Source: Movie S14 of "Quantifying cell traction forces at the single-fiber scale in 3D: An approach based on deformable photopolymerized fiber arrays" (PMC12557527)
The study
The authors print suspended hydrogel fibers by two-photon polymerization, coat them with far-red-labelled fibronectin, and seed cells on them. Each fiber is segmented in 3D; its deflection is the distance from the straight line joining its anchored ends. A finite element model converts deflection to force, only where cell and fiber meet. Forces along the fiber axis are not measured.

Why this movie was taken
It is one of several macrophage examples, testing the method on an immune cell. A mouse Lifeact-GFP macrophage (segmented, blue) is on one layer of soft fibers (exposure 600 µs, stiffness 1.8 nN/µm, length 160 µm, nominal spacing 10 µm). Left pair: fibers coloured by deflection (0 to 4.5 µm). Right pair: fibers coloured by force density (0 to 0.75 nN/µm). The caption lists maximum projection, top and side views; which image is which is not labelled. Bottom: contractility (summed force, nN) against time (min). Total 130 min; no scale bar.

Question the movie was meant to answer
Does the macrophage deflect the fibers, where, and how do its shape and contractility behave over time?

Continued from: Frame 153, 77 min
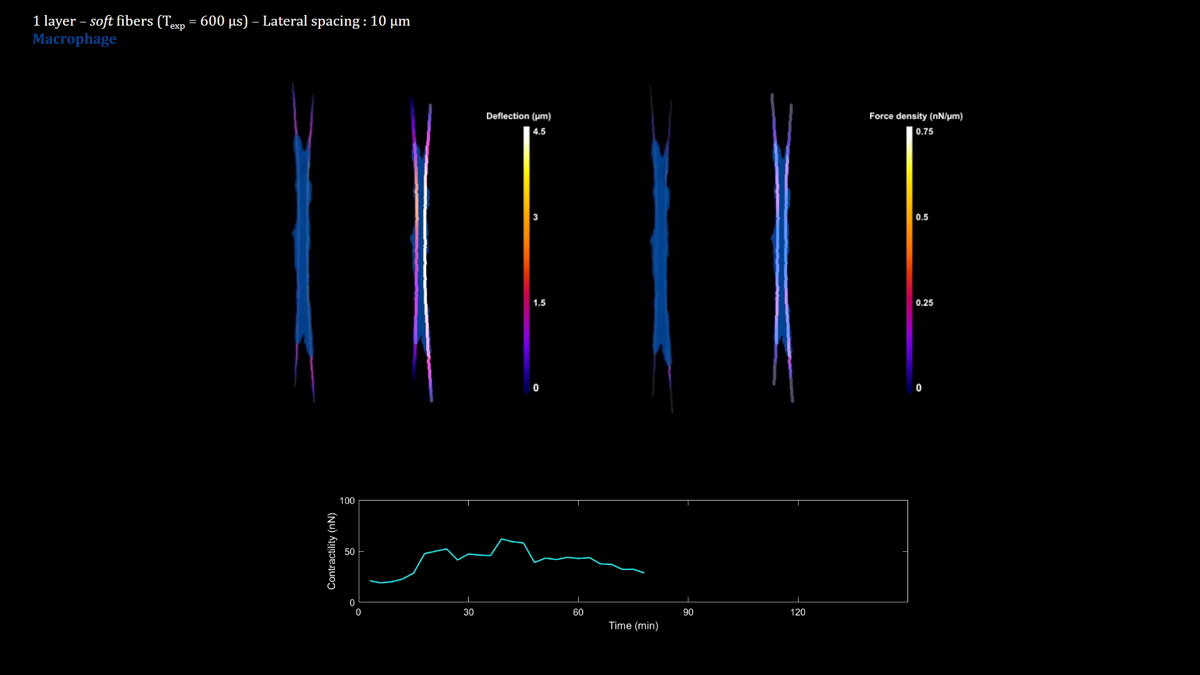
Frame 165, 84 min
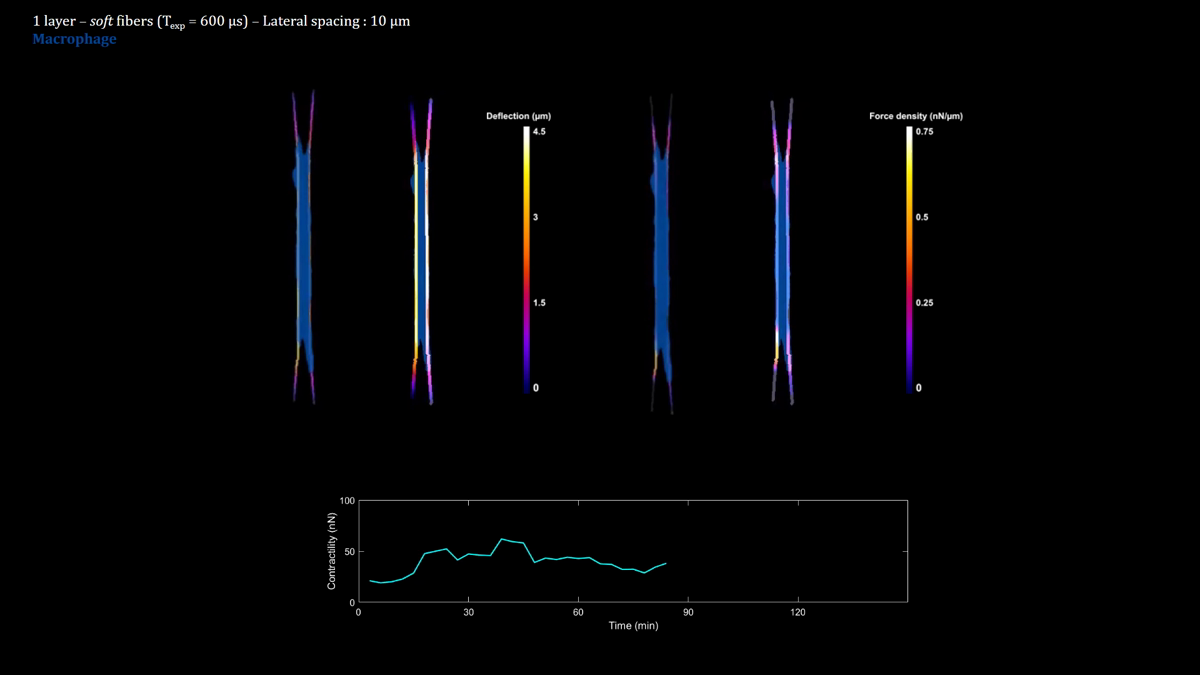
The macrophage regains pull, reversing its decline: contractility climbs from about 29 to 38 nN in two similar steps, and load returns from the body to the arm regions. During the first step, the longest arm on the more deflected fiber advances by roughly 8 µm, then holds while force keeps rising. Renewed adhesion and myosin II activity could both contribute. The body edges become straighter, and most flank bulges disappear.

In that first step the fibers also spring about 1.5 µm apart, from the smooth bow at 77 min to a nearly parallel course beside the body that splays near its ends. Pull therefore rises as the fibers separate. That fits force concentrated where they change direction, at about 0.2–0.3 nN/µm near several arms, or a change in how the fibers were traced. A peak of 0.5–0.6 nN/µm again extends beyond a segmented tip, on the less deflected fiber beside the advancing arm; force routinely extends about 10 µm past the tips, so this is weak evidence for a hidden tether.

That fiber's deflection drops to about 1 µm, then exceeds 4 µm in the second step, while its partner stays near the ceiling and the gap narrows by only about 0.3 µm. That second swing cannot be mainly inward pulling; out-of-plane bending or a shifted reference line is likelier.

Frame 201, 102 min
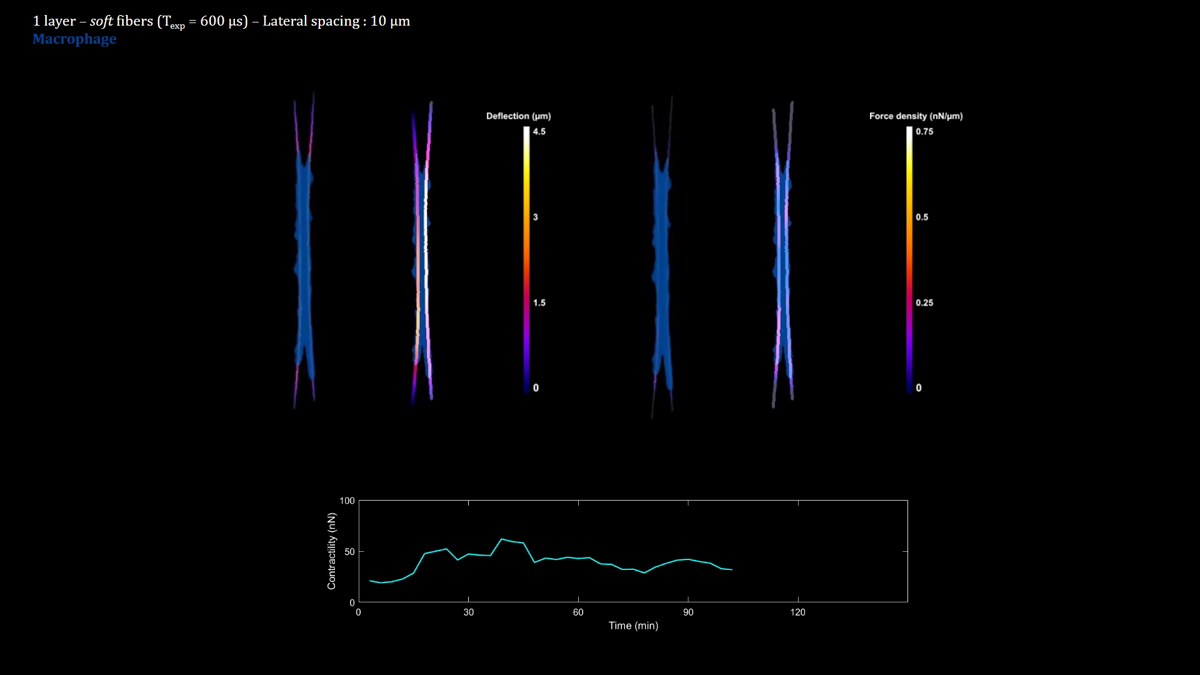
The macrophage's recovery of pull peaks and then reverses, while its arms keep shifting toward one end. Contractility rises from about 38 to 42 nN by 90 min, eases to about 39 by 96, drops to 33 by 99 and holds near 32. The cell keeps both its footholds and its long bridge, so force is being adjusted without detachment, probably through weaker myosin II activity or adhesion slippage. At the end away from the longest arm, both tips withdraw by about 4–7 µm and the wedge between them by a similar amount, continuing the creep seen by 77 min.

As pull settles low, the short arm on the less deflected fiber, at the advancing end, regrows by about 10–12 µm between 99 and 102 min, and small bulges again roughen the flanks. The force peak beyond that arm's tip disappears as it advances, which may only mean that the contact was segmented differently.

The fibers twice draw about 1.3 µm closer, at 96 and 102 min, and part again between, without any matching rise in contractility. At 93 min, the force peak had already vanished, with high force near both ends of the partner fiber; by 99 it was back. Because total contractility changed little at 93, this swap probably reflects unstable reconstruction more than a real transfer of load. The alternating deflection of the first fiber, from about 1 to over 4 µm, supports that caution.

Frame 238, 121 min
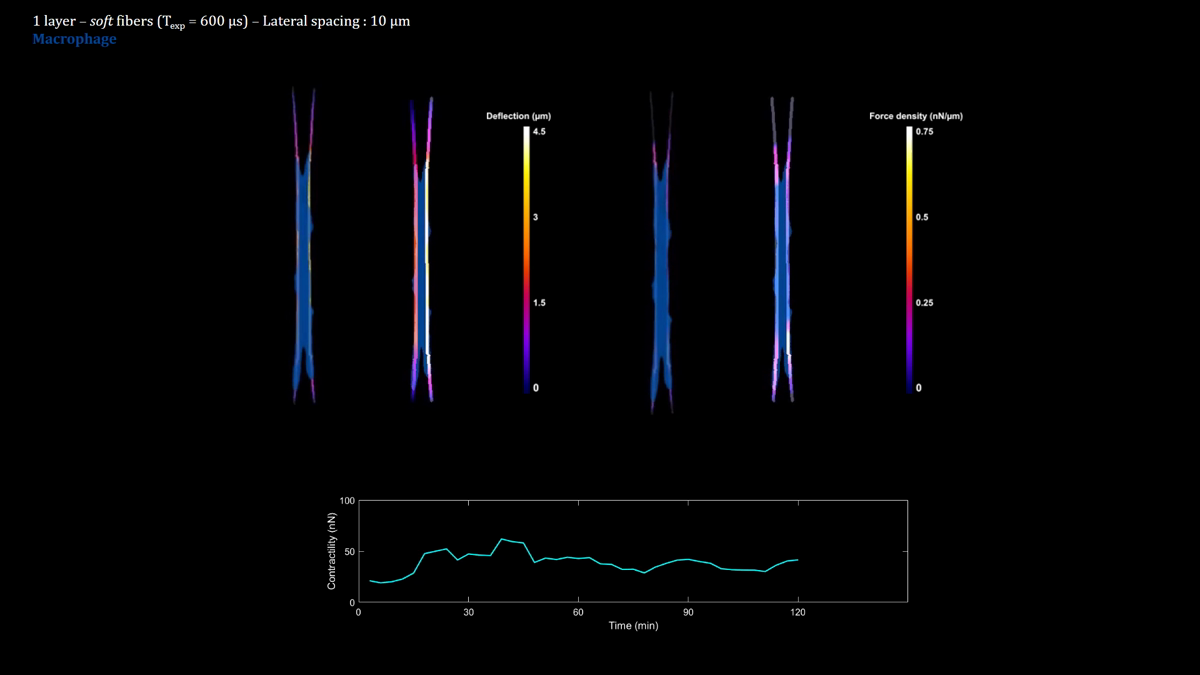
The macrophage holds a low, steady pull for about 10 minutes, then recovers. Contractility stays near 30–32 nN until about 111 min, then climbs to roughly 42 nN by 120, its second rebound of this size. The short arm on the less deflected fiber keeps advancing, by about 10 µm and mostly before 108 min, so protrusion again precedes the stronger pull. At the opposite end the arm on the same fiber withdraws by about 6 µm. Adhesions probably need minutes to mature and couple to myosin II, though two episodes do not prove cause.

As pull rises, the flank bulges largely flatten, as near 84 min, consistent with a tauter cortex. The fibers alternate between a close, bowed course at 102–105 and 111 min and a wider, straighter one at 108 min and from 114 min on, differing by about 1–1.5 µm. The stronger pull thus comes with the wider course, while force density strengthens near the arms; pulling closer to the anchors takes more force for the same bending. A shift in fiber tracing could also contribute, because at 108 min the fibers separate with no change in force.

At 118 min the less deflected fiber reads above 4.5 µm almost to its hooked end, then recovers, so a segmentation or reference-line error now best explains its swings. Because contractility stays high at 120 min, the rebound itself is probably real.

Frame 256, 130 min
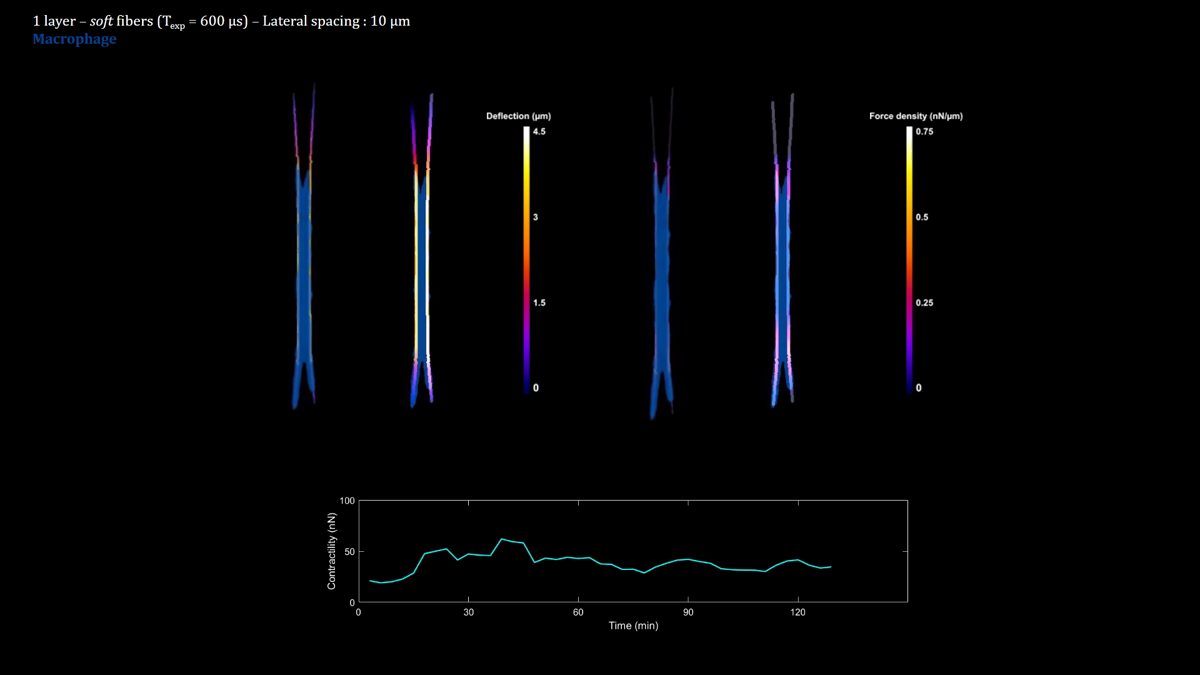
The macrophage is shifting its whole grip along the fibers while its pull eases again. At one end both arms advance, each by about 7–9 µm, and the arm on the less deflected fiber reaches the limit of the visible fiber by 127 min. At the opposite end the arm on the more deflected fiber retreats by about 8 µm, while its neighbour gives up only 1–2 µm. Both wedge tips move 6–7 µm the same way, so this is net translocation: probably adhesion at the advancing end with release at the other. It continues the creep that began around 70 min, which has carried the cell's middle roughly 20 µm along the fibers.

Contractility falls from about 42 to 34 nN, then levels near 35. Adhesion turnover may lower the pull. Protrusion this time accompanies weakening, so it does not reliably predict a rise. Flank bulges reappear, then flatten by 130 min without a matching recovery, which weakens their link to cortical tension.

At 123 min the fibers again sit about 1.5 µm closer for one step, yet the less deflected fiber then reads only about 1–1.5 µm; it reads over 4 µm once they part. Its readings are too erratic, and run the wrong way, for a pulling change. Overall, this macrophage clearly bends soft fibers, peaking near 62 nN early, then fluctuating around 30–45 nN.

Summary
The macrophage pulls through a cell bridge between two suspended fibers, gripping each with arms that extend and retract. Integrins on fibronectin, actin polymerization and myosin II probably drive this, though none can be resolved here. At 0 min the cell is an H with four long arms on nearly straight fibers. By 4 min both fibers bow inward at its body, and by 22 min the body has zipped up most of the gap, leaving a long, rod-like cell. Contractility starts near 20 nN, reaches 28 nN around 13 min, jumps to 48 nN in one step and peaks near 62 nN at about 39 min, as arms at one end shorten. It drops to 39 nN by 49 min, holds at 42–44 nN, then declines to 29 nN around 77 min. Two rebounds to about 42 nN follow, near 90 and 120 min, ending near 35 nN. Arms keep cycling while the bridge persists. From about 70 min the cell also creeps toward one end, its middle moving roughly 20 µm by 130 min, with a final surge after 121 min.

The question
The movie answers this partly. The macrophage clearly bends both fibers: compare their near-parallel course at 0 min with the inward bowing at 13, 84 and 130 min. Seen from above, each fiber bows inward by about 1–3 µm, often nearly equally. Bending is greatest along the body, whereas force density is often highest near the arms (49, 84 min). Shape changes most in the first 22 min; contractility rises early, peaks, then fluctuates at a lower level. Exact force location and load sharing are less secure. One fiber's deflection reading swings between about 1 and over 4 µm without matching inward bending, its partner's first reading probably has a reference error, and force is mapped about 10 µm past most arm tips. Axial pulling is unmeasured, no relaxed reference is shown, and this is one cell.

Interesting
1. Pull rises and falls over tens of minutes while the bridge persists. This could reflect fluctuating myosin II activity or adhesion turnover. I am fairly sure of the fluctuations but not of a rhythm, since there are only two late rebounds. Longer recordings with myosin and adhesion reporters, plus ROCK inhibition, would test this.

2. Pull and pinching do not go together. Contractility nearly doubles around 18 min as the mid-body gap widens slightly, and the close, bowed course at 77, 102–105 and 111 min coincides with low pull. Load moving toward the anchors could explain this, since fibers resist more there, but abrupt changes in fiber tracing could too; confidence is low. Imaging the fibers alone at higher resolution, and recording their shape after detaching the cell, would distinguish them.

3. Over the last hour arms mostly advance at one end and retreat at the other, fastest in the final 9 minutes as pull eases. The cell is slowly migrating, probably by coordinating front adhesion with rear release. I am confident of the shift, but not of what sets its direction or whether it lasts. Longer tracking with Rac and RhoA sensors could test it.

